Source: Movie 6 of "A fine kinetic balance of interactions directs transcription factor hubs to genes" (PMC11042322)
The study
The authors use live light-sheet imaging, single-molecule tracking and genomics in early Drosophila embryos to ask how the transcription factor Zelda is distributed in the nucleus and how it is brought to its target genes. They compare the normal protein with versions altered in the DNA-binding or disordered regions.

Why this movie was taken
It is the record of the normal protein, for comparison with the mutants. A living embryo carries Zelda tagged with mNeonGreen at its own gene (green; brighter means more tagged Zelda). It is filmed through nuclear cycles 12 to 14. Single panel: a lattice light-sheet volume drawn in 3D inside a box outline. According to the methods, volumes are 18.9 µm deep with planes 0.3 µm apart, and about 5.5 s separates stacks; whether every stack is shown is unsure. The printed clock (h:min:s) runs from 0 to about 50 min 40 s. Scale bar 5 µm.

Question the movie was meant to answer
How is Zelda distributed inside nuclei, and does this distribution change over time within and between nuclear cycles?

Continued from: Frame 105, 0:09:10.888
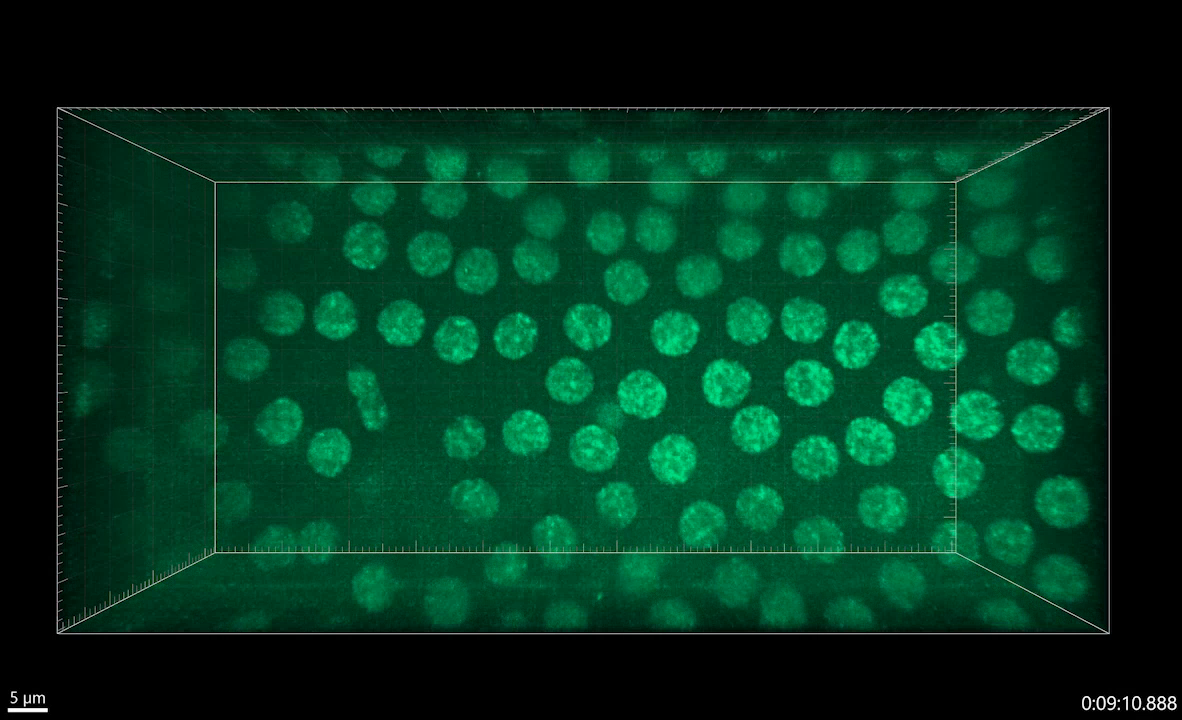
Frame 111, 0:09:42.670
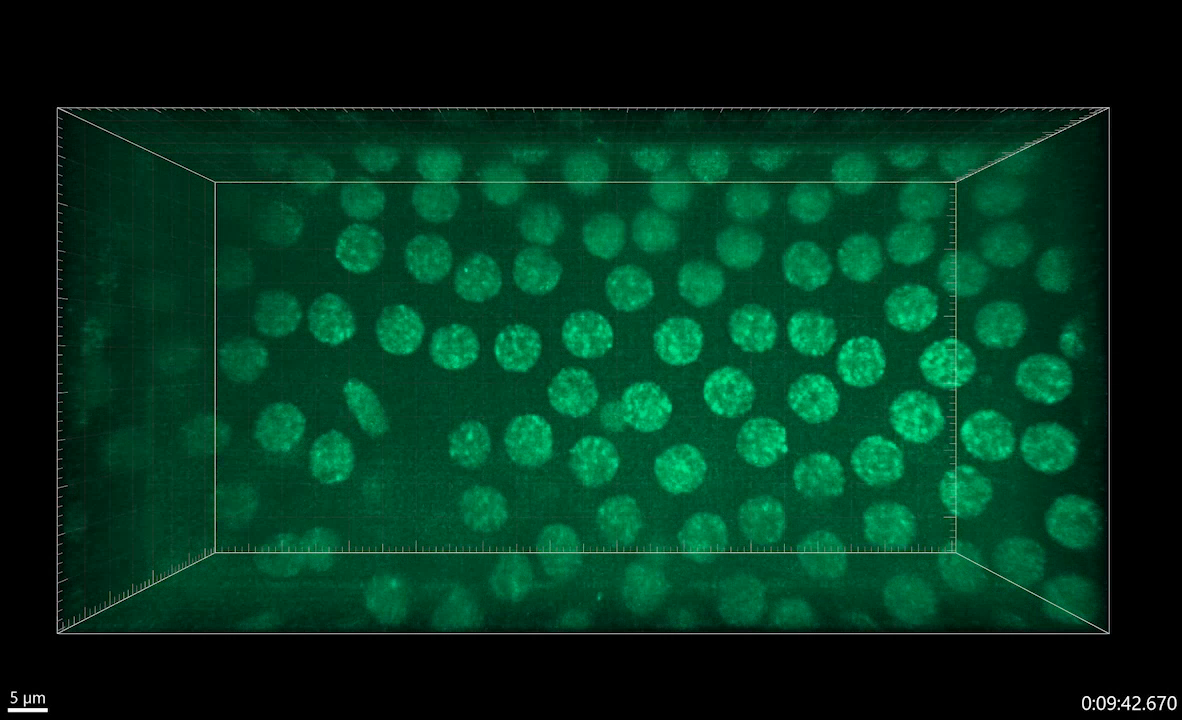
The joined pair on the lagging side has become a single elongated nucleus. Over about 30 seconds its neck fills in until a spindle-shaped body with no visible waist remains, still patchy with Zelda. This strengthens the case for one continuous nuclear compartment, from failed sister separation or fusion, although rotation could hide a remaining neck. It may carry extra chromosomes, but DNA content is not shown. It stays narrow while its neighbours are round, so its shape has not relaxed.

The other cycle 13 nuclei still widen by about 5% and dim hardly at all, so Zelda import continues to fill a growing volume, though swelling is now slower. Inside the best-resolved nuclei, foci increase slightly in number with nuclear area, while their spacing and contrast change little. The early sharpening of the pattern therefore seems to have levelled off, although it fluctuates between stacks. Zelda is probably spreading across more sites as chromatin continues to open.

The cortical nuclei drift together again while the companion barely moves, so its neighbour now slides back against it, still without evidence of attachment.

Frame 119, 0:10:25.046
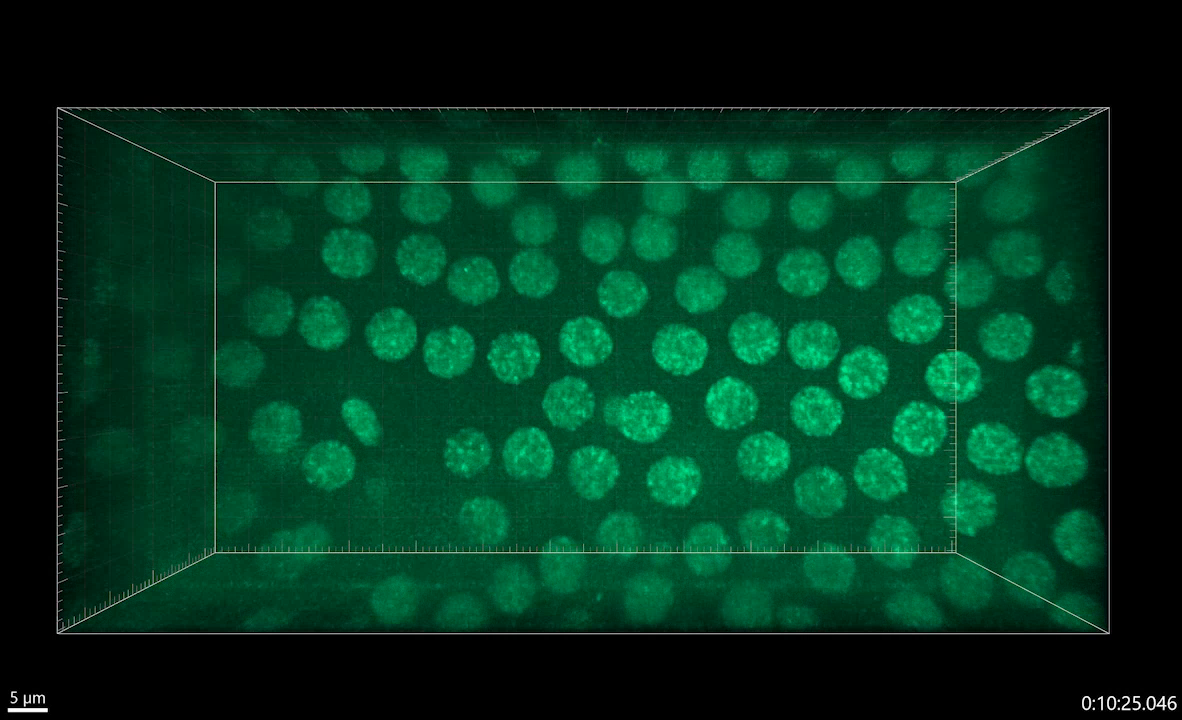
The cycle 13 nuclei approach a steady interphase, but they are still growing slowly and taking in Zelda. Over about 40 seconds they widen by about 4%, adding perhaps an eighth to their volume, and become only slightly dimmer without the cytoplasm clearly brightening. Residual dilution and bleaching could account for the dimming, and nothing supports substantial export. Inside, foci and darker gaps keep rearranging at about the same spacing and contrast.

The elongated nucleus on the lagging side shortens by about a fifth into a smoother oval, with no waist returning, which further supports one continuous compartment. It does not broaden as it shortens, and it becomes slightly brighter while its neighbours dim. Simple rounding under surface tension at constant volume should have widened it, so it may be compacting, or it may be turning towards the line of sight. It still retains Zelda, but its internal patches are less distinct than in its better-resolved neighbours.

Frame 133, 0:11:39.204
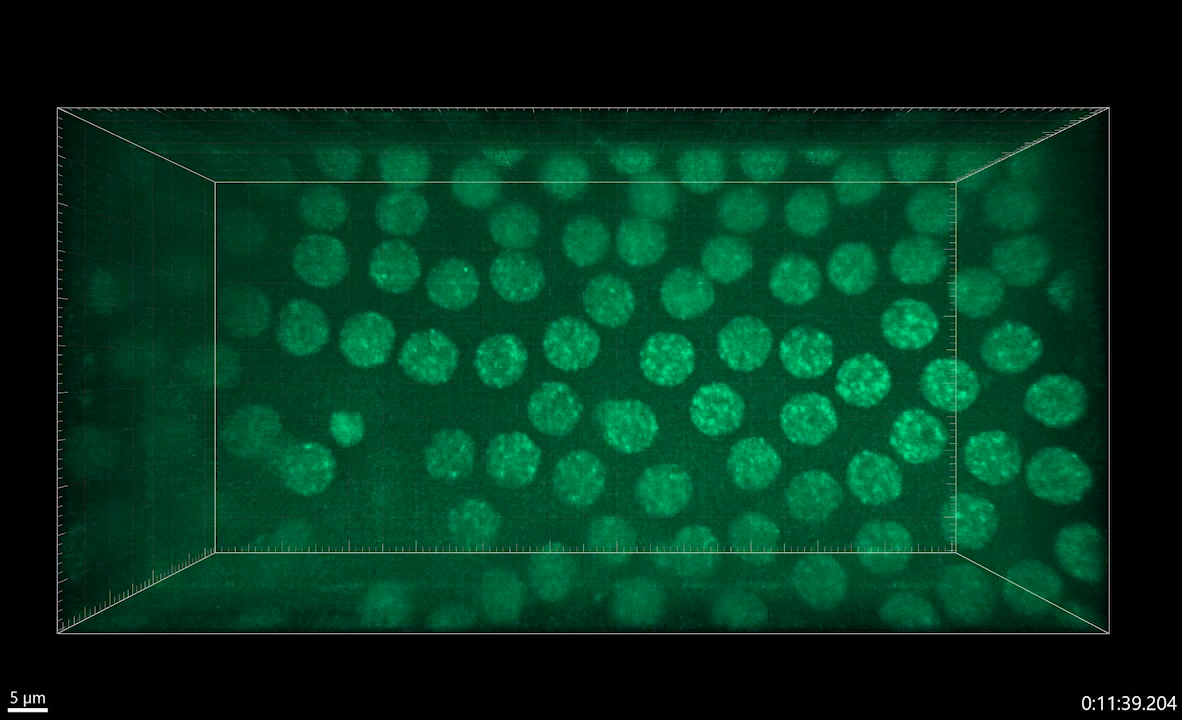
The cycle 13 nuclei stay in interphase, while the abnormal nucleus on the lagging side becomes compact. Over about 75 seconds its length falls by about a third with hardly any gain in width, leaving a small, nearly round body. It also brightens slightly while its neighbours dim. If it were a spindle seen from the side, its volume would have fallen by about a quarter, so it is probably condensing and concentrating its Zelda rather than merely relaxing; turning end-on or sinking could contribute. It lags slightly behind its neighbours' drift, which hints that it may be loosening from the cortex. It is much smaller than they are, which gives no support to my idea of extra chromosomes; incomplete decondensation or limited import may restrict its growth.

Elsewhere, the nuclei still widen by about 4%, with little loss of brightness, so slow growth and Zelda import continue. Patches keep rearranging, and some nuclei show rounded Zelda-poor gaps. The companion becomes largely hidden as its neighbour slides over it, so this is not evidence of fusion.

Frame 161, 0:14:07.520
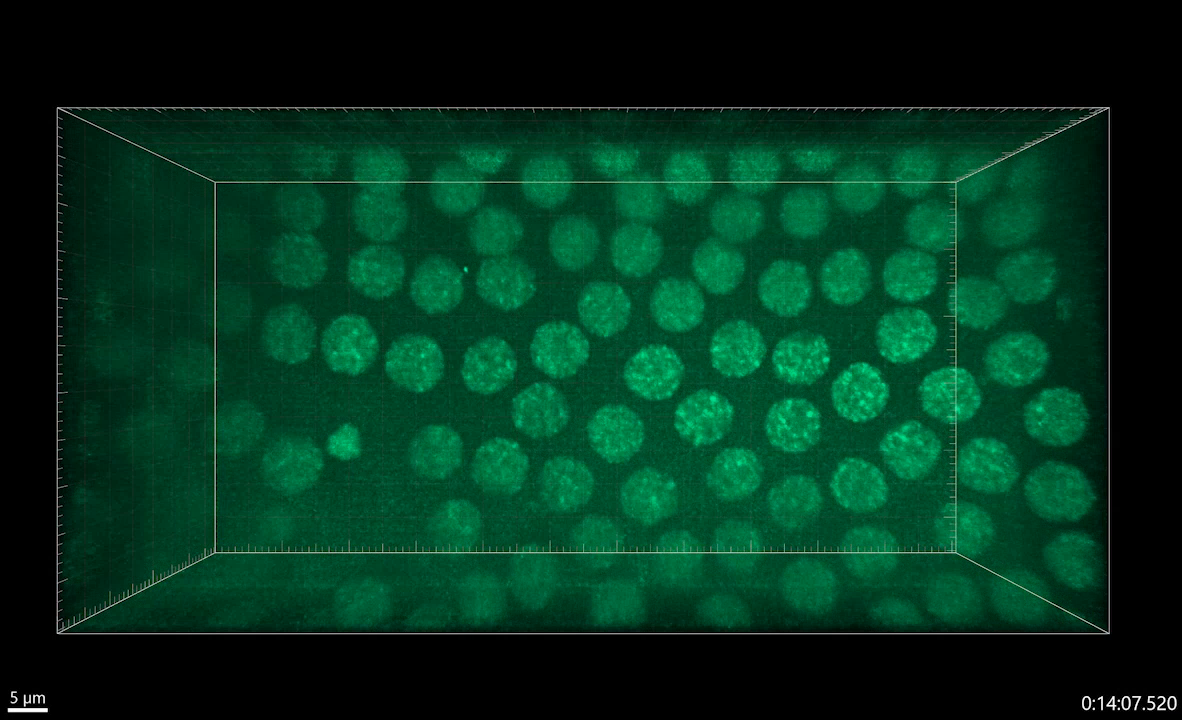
The cycle 13 nuclei keep a steady interphase. Over about two and a half minutes they widen by only about 4% and dim by roughly a tenth, without a clear cytoplasmic gain, so bleaching with slight dilution remains a sufficient explanation. Zelda foci still rearrange over a slightly finer background at about the same contrast, and no nucleus shows the rapid emptying seen before the last mitosis. Swelling has thus slowed to a fraction of its early rate, which suggests that decondensation and import are nearly complete.

The abnormal nucleus stays small and becomes less regular, yet holds its Zelda better than its neighbours, which dim. It no longer shares their drift and separates from those on one side, strengthening the case that it is losing its cortical anchorage. In other work, abnormal nuclei are removed from the cortex into the yolk (PMC3566930); sinking is not shown here. The companion is no longer distinguishable, perhaps faded or hidden.

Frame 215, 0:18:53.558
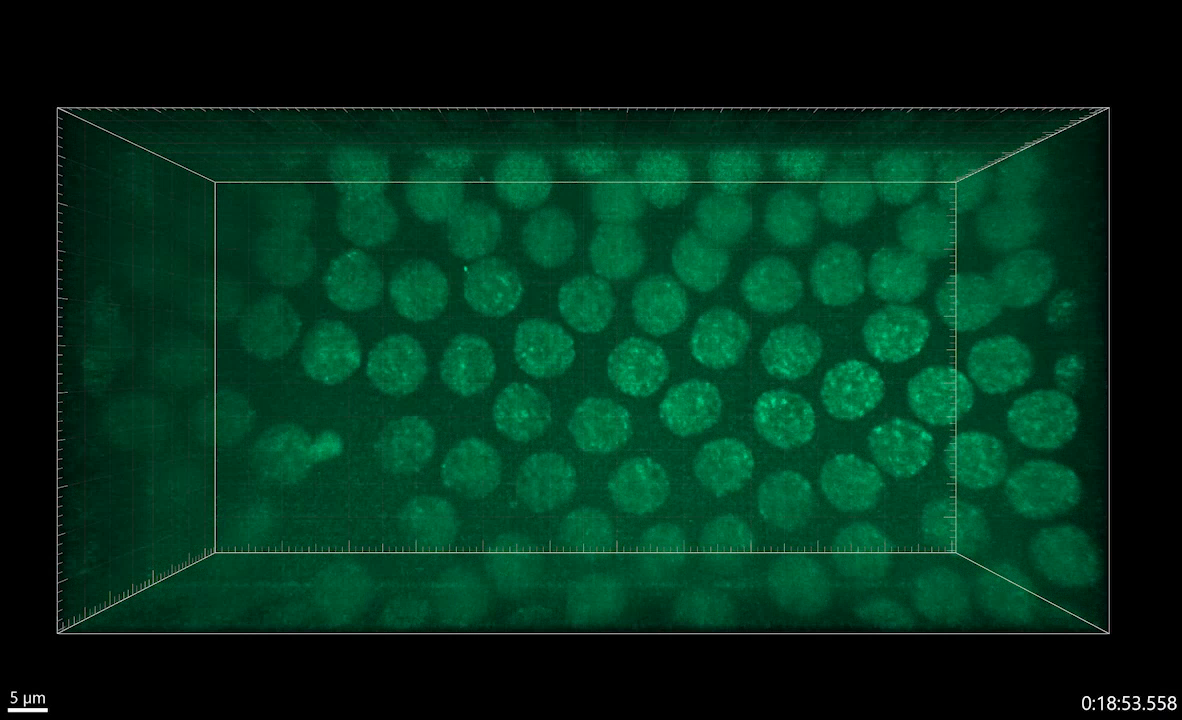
The cycle 13 nuclei are in later interphase, still holding most of their Zelda. Over nearly five minutes they dim gradually, while their size barely changes. In the best-resolved nuclei, the patches become slightly smaller and lose a little contrast over a smoother nucleoplasm, but their number hardly falls, and a few outlines become slightly oval or angular by the end. Zelda is probably still bound and clustered at a similar number of places, with less of it concentrated in each. The cytoplasm does not brighten, so bleaching could explain the dimming, and no nucleus is emptying rapidly yet.

The abnormal nucleus now loses its brightness advantage and becomes less distinct, perhaps through declining Zelda retention or sinking. It shifts toward its nearest neighbour and touches or overlaps it in the last minute or two. Because it now broadly follows the cortical drift, my case for lost anchorage is weaker. The apparent junction may be overlap in depth, and fusion is not shown.

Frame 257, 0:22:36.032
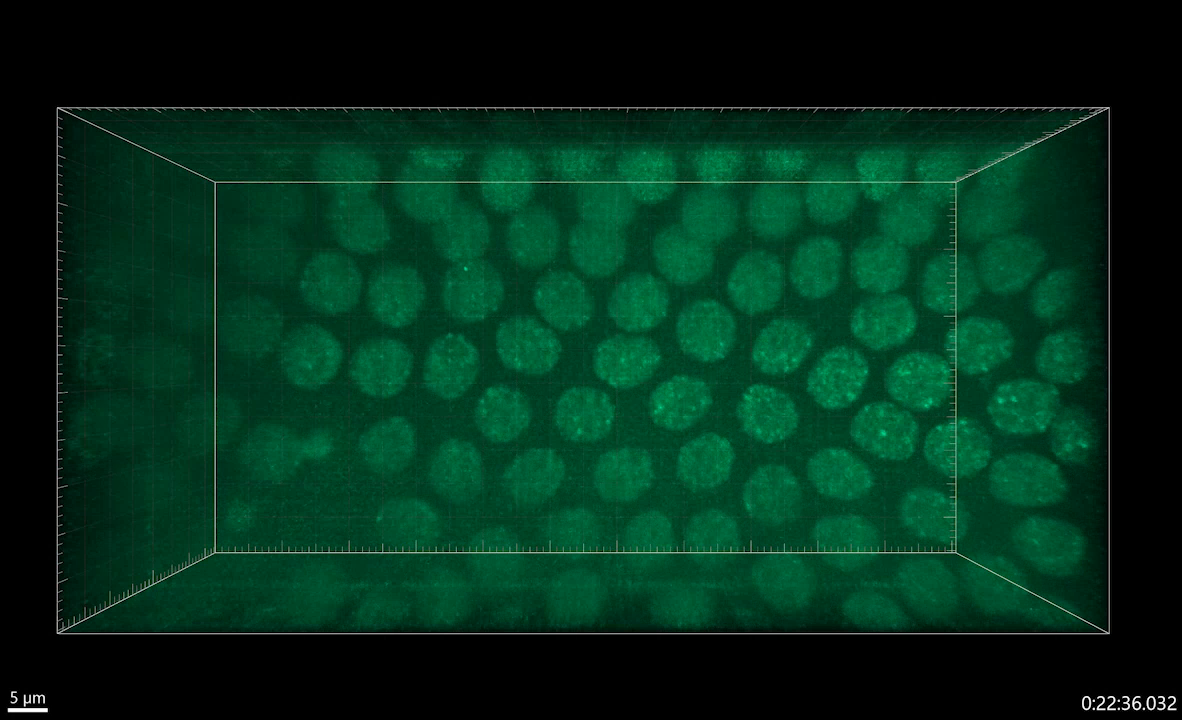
The cycle 13 nuclei may be approaching mitosis, but they have not yet released their Zelda. Over nearly four minutes they lose brightness gradually, and the cytoplasm dims slightly too. The two fall in about the same proportion as in the preceding minutes, so bleaching beneath a constant haze is enough and leakage is not shown. More nuclei become oval, with long axes pointing in different directions. Centrosomes and microtubules pulling on the envelope before division could do this, but neither is labelled.

Zelda's mesh loses about a tenth of its contrast, while the number of foci stays nearly the same. In the best-resolved nuclei, one or two foci sometimes stand out strongly over a smoother nucleoplasm. These change between stacks, so they are probably transient clusters or sites passing through focus, not proven stable loci.

The abnormal nucleus stays against its neighbour as both drift and dim, which makes chance overlap in depth less likely. A waist persists, so I see contact but not fusion.

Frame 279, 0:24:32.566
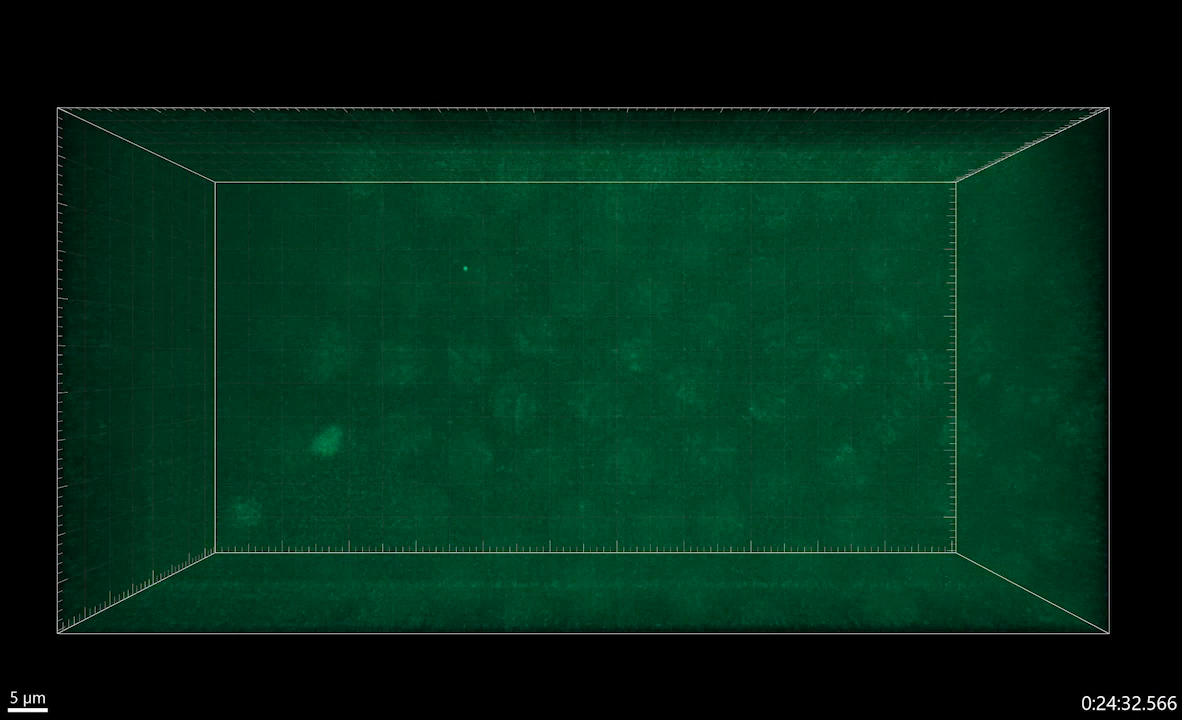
The cycle 13 nuclei now enter mitosis and release nearly all their Zelda into the shared cytoplasm. Loss is gradual at first, then steep: within about another minute nuclei fall almost to the level of the cytoplasm, which brightens as they empty. This coupling fits escape through a permeabilising envelope; bleaching or degradation alone would not brighten the cytoplasm.

The smooth pool drains first, leaving sparse foci and then faint, irregular clusters within the former nuclear areas. These probably mark Zelda still on condensing chromatin, though no marker shows chromosomes. Neighbourhoods empty in sequence, with about 40 seconds between the first and last parts of the field, as expected for a mitotic wave like those described in other work (PMC3813724).

The abnormal nucleus stays compact and Zelda-rich while the neighbour it touched empties, so their contents did not merge. It even brightens over the cytoplasm by roughly a third. Its envelope has probably stayed closed so far and may be taking up released Zelda, although compaction or coming into better focus could also brighten it. A second small, rounded body nearby also retains Zelda; its identity is unclear.

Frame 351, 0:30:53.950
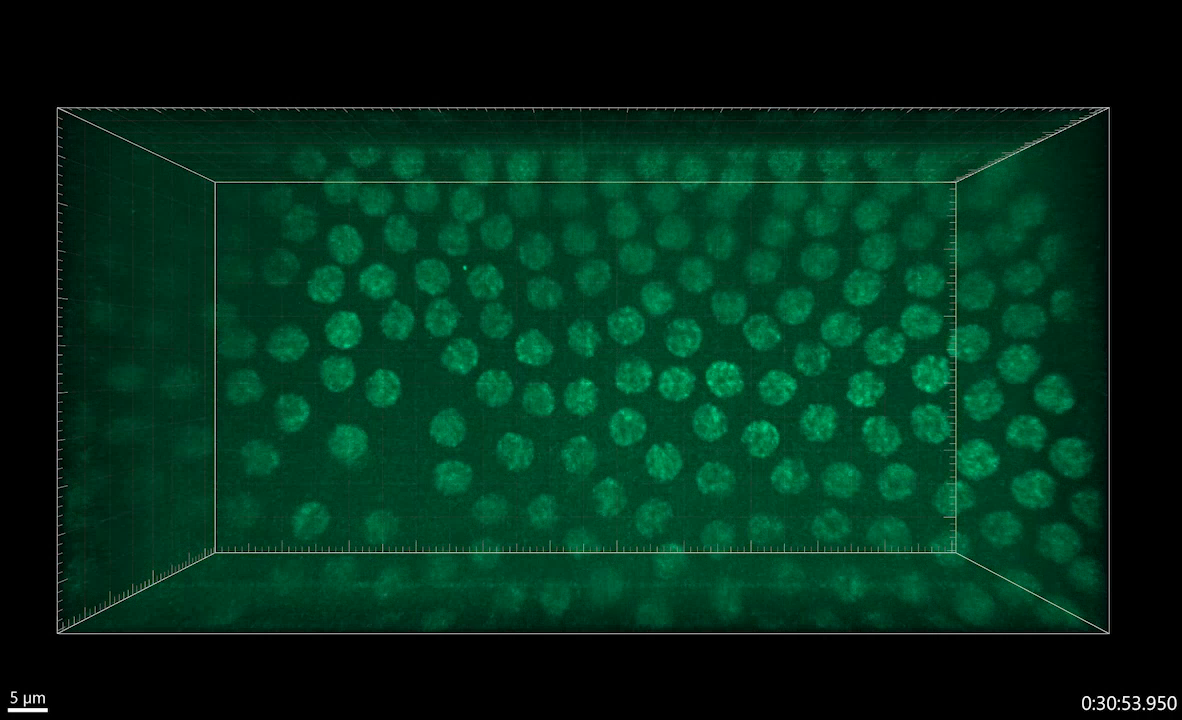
The embryo has completed its second recorded mitosis, and its nuclei, presumably now in cycle 14, have reloaded Zelda. The last clusters disappear within about a minute, and Zelda stays nearly uniform in the cytoplasm until after 27:43, again with no detectable chromosome retention. By 28:46, small, irregular nuclei already hold clumped Zelda, so import and probably chromatin binding begin before they round up. Over the next two minutes they widen by roughly half yet stay as bright or brighter while the cytoplasm darkens, so import outpaces swelling. About five clumps per nucleus become nine or so smaller foci over a fuller nucleoplasm, probably as chromatin decondenses.

Refilling starts on the side that emptied first and reaches the lagging side about half a minute later, which strengthens the mitotic-wave reading over depth alone.

The abnormal nucleus is faint by 25:36 and nearly gone a minute later, after its neighbours had emptied. Late envelope opening or sinking would fit, so an envelope closed through the whole mitosis is now doubtful. Nuclei are sparse near its former place, perhaps because it left no normal daughters.

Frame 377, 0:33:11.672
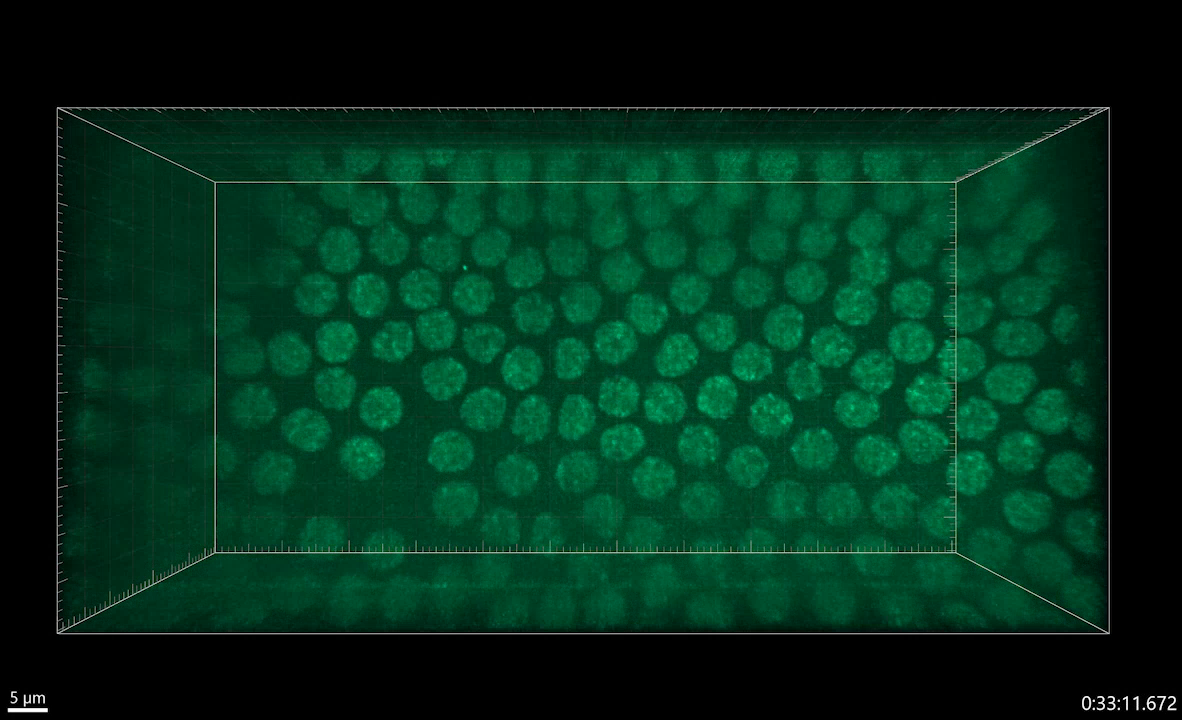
The cycle 14 nuclei are still swelling into early interphase, but Zelda import no longer outpaces that growth. Over about two and a quarter minutes they round up and widen by roughly 15%, implying about half as much volume again if they grow equally in depth. Zelda dims only modestly while the cytoplasm stays dark, so total nuclear Zelda has probably still risen, with dilution, bleaching and a shrinking cytoplasmic supply limiting its concentration.

Inside, coarse clumps and wide gaps give way to smaller, discrete foci over a more even nucleoplasm. Chromatin is probably decondensing and spreading Zelda's binding sites through a larger volume. The foci rearrange between stacks, so individual sites cannot be followed. The same progression followed the previous mitosis, suggesting that each cycle rebuilds this pattern.

One nucleus grows less than its neighbours yet keeps Zelda foci, so its import works; limited expansion or its depth could explain its size. The sparse patch near the lost abnormal nucleus narrows as adjacent nuclei swell and drift, but is not filled by new ones.

